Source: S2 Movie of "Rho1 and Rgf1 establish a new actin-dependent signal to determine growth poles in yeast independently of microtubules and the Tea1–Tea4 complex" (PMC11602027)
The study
The authors use the rod-shaped fission yeast Schizosaccharomyces pombe to ask how cells choose and mark their growth sites at the cell tips. They examine Rgf1, an activator (GEF) of the GTPase Rho1, and its relation to the polarity landmark proteins Tea1 and Tea4, which earlier work showed travel to the tips on growing microtubule ends.

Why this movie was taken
It shows living rgf1Δ cells, which lack Rgf1; S1 Movie is the wild-type counterpart. Green is Tea4-GFP, the landmark protein; red is mCherry-Atb2 (alpha-tubulin), marking microtubules. Single panel, no drug treatment mentioned. Each frame is a maximum-intensity projection of 6 Z-slices 0.5 µm apart. The caption gives one picture every 20 s for 8 min (24 frames in the file); the main text mentions 15 s intervals for this type of experiment, so the interval is slightly unsure. No clock is printed. Scale bar 2 µm.

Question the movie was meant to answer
In cells without Rgf1, where is Tea4 relative to the microtubules and the cell tips, and how does its signal behave over time?

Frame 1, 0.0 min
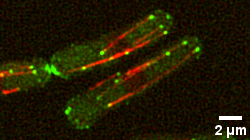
These fission yeast cells are in interphase: long bundles of tubulin (mCherry-Atb2) run along the cell axis, with no spindle in view. In such bundles, earlier work shows, minus ends overlap near the middle and plus ends grow toward the tips. Tea4 rides those plus ends with Tea1 and the kinesin Tea2. When a microtubule touches the tip and shrinks back, the landmarks are normally left on the cortex, anchored partly by Mod5, where Tea4 links Tea1 to the formin For3 and so to actin-based growth. The movie asks whether this hand-over and retention still work without the Rho1 activator Rgf1.

Tea4 is clearly still loading onto microtubules in rgf1Δ cells. Bright dots cap many bundle ends, and others sit along the lattice, probably plus ends of shorter microtubules within a bundle or particles in transit. At the tips, Tea4 is sparse: a few separate dots, several of them still on microtubule ends, rather than a filled cap. The lower cell's left tip holds a small cluster with no microtubule reaching it, so some Tea4 does get onto the cortex. The strongest cortical signal lies where the upper cell meets its left neighbour. These may be new ends left by a division, but the upper cell is already about 11 µm long, so it is no longer newborn, and the two could simply be touching. One frame cannot show whether deposits last.

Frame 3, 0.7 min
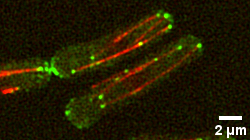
Transport along microtubules is working without Rgf1: Tea4 rides growing plus ends outward at roughly 1-3 µm/min. Along the upper cell's lower bundle, dots move in opposite directions, away from the middle of the cell, as expected for antiparallel microtubules. This supports reading the lattice dots as plus ends of microtubules within the bundle.

Delivery also occurs. In the upper cell, a Tea4-capped end grows about 1 µm into the free tip and meets a dot already on the cortex, leaving one brighter spot. In the left neighbour, Tea4-bearing ends advance close to the shared junction.

Retention looks mixed. The cortical cluster at the lower cell's left tip survives without a visible microtubule but loses roughly a fifth of its signal. At its right tip, one end keeps its Tea4 while contacting the cortex, but a second dims, then its microtubule shortens, leaving no clear dot on the cortex while another Tea4 dot follows along the same bundle. That end may have undergone catastrophe before proper contact, so this single case does not establish faulty anchoring.

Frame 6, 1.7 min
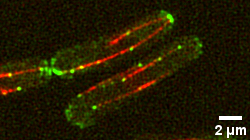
Without Rgf1, the lower cell's right tip fails to keep its Tea4 once the microtubule that fed it lets go. The Tea4-capped end had touched the cortex for about a minute, similar to the 0.9 ± 0.4 min reported for wild-type microtubules (PMC4154295). Its Tea4 dims while the microtubule still reaches the tip, then the microtubule shortens by more than 2 µm, leaving only scattered spots. Unlike the earlier ambiguous case, this end had clearly made contact, so the hand-over was incomplete or the deposit dispersed quickly. Partial hand-over is not abnormal in itself: in wild type only about a third of delivered Tea1 is built into the cortical network (PMC3094757). The cluster at the same cell's left tip spreads and fades only slightly, with no microtubule feeding it. Bright dots elsewhere argue against bleaching alone, although focus may contribute.

By contrast, two microtubule ends converge at the upper cell's free tip, where Tea4 merges into a bright crescent. At its other end, a leading Tea4 dot reaches the junction with more dots following at about 1-2 µm/min, so supply remains intact. Without wild type alongside, weak retention remains a hypothesis.

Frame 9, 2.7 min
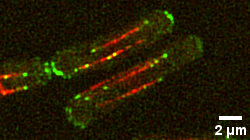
Without Rgf1, a tip can hold Tea4 after its microtubules leave. At the upper cell's free tip, the lower bundle's end shrinks first, then the upper one; both finish 2-3 µm short, yet Tea4 stays on the cortex as a bright, beaded arc. The hand-over therefore worked there, at least over tens of seconds. Its other end also keeps a strong patch as the nearest Tea4-capped end ends up slightly separated. Across the junction, the left neighbour's microtubule loses about 2 µm within 20 s after reaching its tip, and Tea4 stays behind there too. Merging deliveries may have built larger, more stable clusters.

The lower cell's tips remain weakly and patchily labelled, and here supply itself falters. Ends facing its right tip shrink before contact, then pause or regrow with Tea4 on them. Toward its left tip, one capped end shortens and loses its dot before arrival, while others advance at about 1-2 µm/min. Sparse Tea4 there could thus reflect few successful deliveries as well as weak anchoring.

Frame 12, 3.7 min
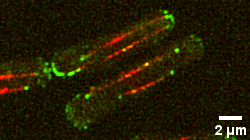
Without Rgf1, the upper cell's free tip holds its Tea4 long enough to bridge a gap between deliveries. Its cortical arc stays bright for at least 40 s with no microtubule touching it, while both bundle ends regrow at about 2-2.5 µm/min, carrying Tea4. Both then reach the cap, which becomes beaded and brightest near the upper bundle's contact. At the opposite end, arriving dots run into the existing patch along the flank, leaving it almost continuous with the Tea4 on the incoming microtubule.

The lower cell still falls short. Its right-facing ends advance only about 1 µm and stop short of the tip, whose unfed Tea4 stays faint and broken. On the left, one dot moves outward at nearly 2 µm/min, but an earlier arrival leaves only a faint spot on the tip's shoulder. A second end, with no obvious Tea4 cap, loses about 2 µm within 20 s, consistent with catastrophe. Unequal delivery therefore probably explains part of the difference between these cells, so a retention defect remains unproven.

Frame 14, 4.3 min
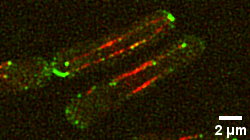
Without Rgf1, the upper cell concentrates its Tea4 into compact clusters while microtubules keep contacting both ends. At its free tip, the beaded arc shrinks to one bright spot where the two bundle ends converge, as the rest of the arc fades and the tip's total signal falls somewhat. Contact may locally reinforce or gather Tea4 while the outlying deposit disperses. At the opposite end, the incoming Tea4 string fuses with the patch within 20 s, and another Tea4 dot approaches at about 2 µm/min.

The left neighbour's upper microtubule loses over 2 µm within 20 s, fitting catastrophe, and its lower one also shrinks. A weakened Tea4 dot stays near where the lower end had been, so shrinkage need not remove all Tea4, though this spot is short of the tip. Tea4 at its junction end becomes more diffuse.

The lower cell remains poorly supplied: one right-facing end advances without reaching the tip, while the other stalls and its Tea4 dims. On the left, the bright dot nearing the tip is replaced by one about 1 µm farther inward, so it either turned back or was lost as another appeared. That dot then dims at the middle-facing end of a short microtubule piece that appears detached, perhaps because its connection is too faint to see.

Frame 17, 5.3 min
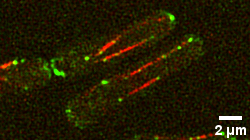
Without Rgf1, the upper cell again retains Tea4 on the cortex after microtubules leave. Both bundle ends retreat 2-3 µm from its junction end, yet the strong patch lasts at least about 20-40 s, reshaping into a curved, lumpy arc. The small dot beside it vanishes as its microtubule withdraws, so small deposits may be less stable or may join the patch. At the free tip, the lower bundle shrinks about 2 µm while the upper still makes contact and Tea4 stays compact.

The lower cell shows a routing problem. A bright Tea4 dot on the middle-facing end of the detached piece moves inward at about 1-2 µm/min and merges with Tea4 at the main bundle's end. The piece lengthens with it, so this is probably a separate microtubule with an inward-facing plus end, carrying Tea4 away from the tip. Toward the right tip, Tea4 dots travel in series at roughly 1 µm/min, bringing the leading end close to the cortex, but the tip remains weakly labelled. One mutant cell cannot tie this misrouting to Rgf1 loss.

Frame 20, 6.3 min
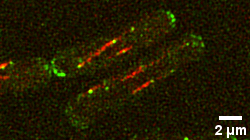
Without Rgf1, the upper cell's free tip again keeps its Tea4 after losing microtubule contact, but in a different shape. While the upper bundle touches the tip, Tea4 stays compact. It lengthens along the cortex by 5.7 min, when the bundle's end has backed off by less than 1 µm. Only then does the bundle shorten by about 4 µm within 20 s, close to the 12 µm/min at which wild-type microtubules shrink after catastrophe (PMC4154295). Tea4 remains as a beaded arc, with nearly the same total signal as before, for at least 40 s. It therefore changed shape rather than being lost. The timing fits my guess that contact gathers Tea4, although cluster mobility or focus could contribute. At the junction end, the patch lasts throughout without visible contact, while an incoming end dims, then regrows with Tea4 on it.

In the lower cell, the inward routing was short-lived: the merged Tea4 splits, and one bright dot heads back toward the left tip on a microtubule end at nearly 2 µm/min. That tip's cortical cluster meanwhile fades almost away. The lower bundle's leftward end loses its Tea4. At the right tip, several cortical dots strengthen as the nearby microtubule-borne dot dims, possibly partial hand-over, though that end now sits slightly short.

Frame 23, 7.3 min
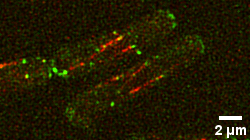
Without Rgf1, Tea4 now thins at both free right-hand tips as their microtubules fail to return. In the upper cell, the beaded arc loses about 40-50% of its signal over about a minute without visible contact, first shrinking to one bright spot with a faint companion, then to two dimmer spots. The leading Tea4 dot advances briefly, then disappears before arrival. My earlier point that this tip keeps its Tea4 therefore needs a limit: the deposit bridges a short gap, then decays. The junction patch stays bright, arguing against bleaching alone. There, a Tea4-capped end grows about 1 µm to the patch's flank and leaves a bright dot as it backs off slightly, consistent with successful hand-over.

In the lower cell, the upper right-facing end retreats about 3.5 µm within 20 s, fitting catastrophe; the possible deposit I noted at that tip fades to a thin arc. Along the lower bundle, a leading Tea4 dot advances at about 1.5 µm/min but is gone by 7.3 min, still more than 2 µm from the tip. The dot heading left vanishes before reaching its tip, though another, lower dot moves that way at roughly 2-3.5 µm/min. Failed deliveries and weak anchoring could both contribute.

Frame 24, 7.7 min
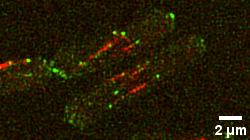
Without Rgf1, the upper cell's free tip still holds one bright Tea4 spot while the nearest microtubule ends remain several micrometres away. Its total signal hardly changes as the two dim spots give way to this one, so no new delivery is needed to explain it. Clusters may have come together on the cortex, but a spot equally bright stood in the same place at 7.0 min, so the dimming between may be only focus or brief reshaping. Either way, decay there is incomplete.

At its junction end, the microtubule withdraws about 1 µm and the patch thins into a row of dots. The recently delivered dot fades, so the hand-over I described may have been brief. Supply continues: a Tea4-capped end in the upper cell advances at roughly 1.5 µm/min, and one in the left neighbour at about 1 µm/min.

The lower cell's right tip keeps only faint spots, with no visible contact; a Tea4 dot remains ahead of the shortened bright part of its lower bundle, perhaps on a faint microtubule. Transport persists, but cortical Tea4 is unstable and unevenly replenished. In the wild-type counterpart movie, tips keep almost continuous caps, one of them through more than 2 min without visible contact. That favours weaker retention without Rgf1, although only a few cells are compared.

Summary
In fission yeast, microtubule plus ends carry Tea4 to the cell tips, where it is left on the cortex to mark growth sites. In these rgf1Δ cells, loading and transport persist throughout: Tea4 dots cap microtubule ends and move at roughly 1-3 µm/min, mostly outward. An end followed in the wild-type counterpart movie moves at about 1.7 µm/min, so transport looks similar.

Delivery is uneven. In the upper cell, two bundle ends bring Tea4 to the free tip by 1.7 min. The deposit survives loss of visible contact at 2.7 min, is replenished around 3.7 min and is compact at 4.3 min. It lengthens into a beaded arc from 5.7 min, just before the upper bundle retreats, then loses about half its signal within a minute of 6.3 min, with one spot left at 7.7 min. The patch at the junction with the left neighbour lasts throughout but thins to a row of dots.

The lower cell's tips stay sparse, as many microtubules shrink before arrival or leave little behind. Later microtubules look shorter, but bleaching may hide faint single ones, so late "unfed" tips are less certain.

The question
Without Rgf1, Tea4 sits on microtubule ends, along bundles and at tips, as discontinuous dots, arcs or compact patches. Its cortical signal fluctuates: it can outlast visible microtubule contact by tens of seconds, but often disperses, fades or changes shape.

The movie answers the descriptive question. Frames at 0.0 and 1.7 min show loading and delivery; 2.7 and 6.3 min show retention without visible contact; the lower cell's right tip from 0.7 to 1.7 min and the upper cell's free tip from 6.3 to 7.3 min show loss after contact. In the wild-type movie, tips keep almost continuous Tea4 caps throughout, one of them through more than 2 min without visible contact. Earlier work likewise found little exchange of wild-type tip Tea1 over 5 min (PMC3094757). The comparison points to weaker retention without Rgf1 rather than failed transport. It does not show how Rgf1 acts, and few cells, bleaching and uneven delivery limit it.

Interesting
1. Tea4 at the upper cell's free tip alternates between compact spot and beaded arc. Cortical clusters may move and merge, perhaps helped by microtubule contact; the change between 7.0 and 7.7 min, without contact, could be focus. In wild type, the Tea1 network is proposed to focus itself toward its centre (PMC3094757). Confidence: moderate for reshaping, low for mechanism. Test: fast, full-volume imaging with photobleaching, before and after microtubule depolymerization.

2. Tea4 persists longest at the junction and at the tip that received converging deliveries, and least at the lower cell's tips. Larger clusters may be more stable, or these ends may have different histories or anchors. Confidence: low to moderate. Test: relate deposit size and delivery number to lifetime in many cells, with cell-wall staining to identify old and new ends.

3. Around 5.3 min, a seemingly detached microtubule piece carries Tea4 inward in the lower cell. It may be a misoriented microtubule, but a faint connection could be hidden. Confidence: low. Test: label plus ends with Mal3 and compare the frequency of inward growth in wild type and rgf1Δ.

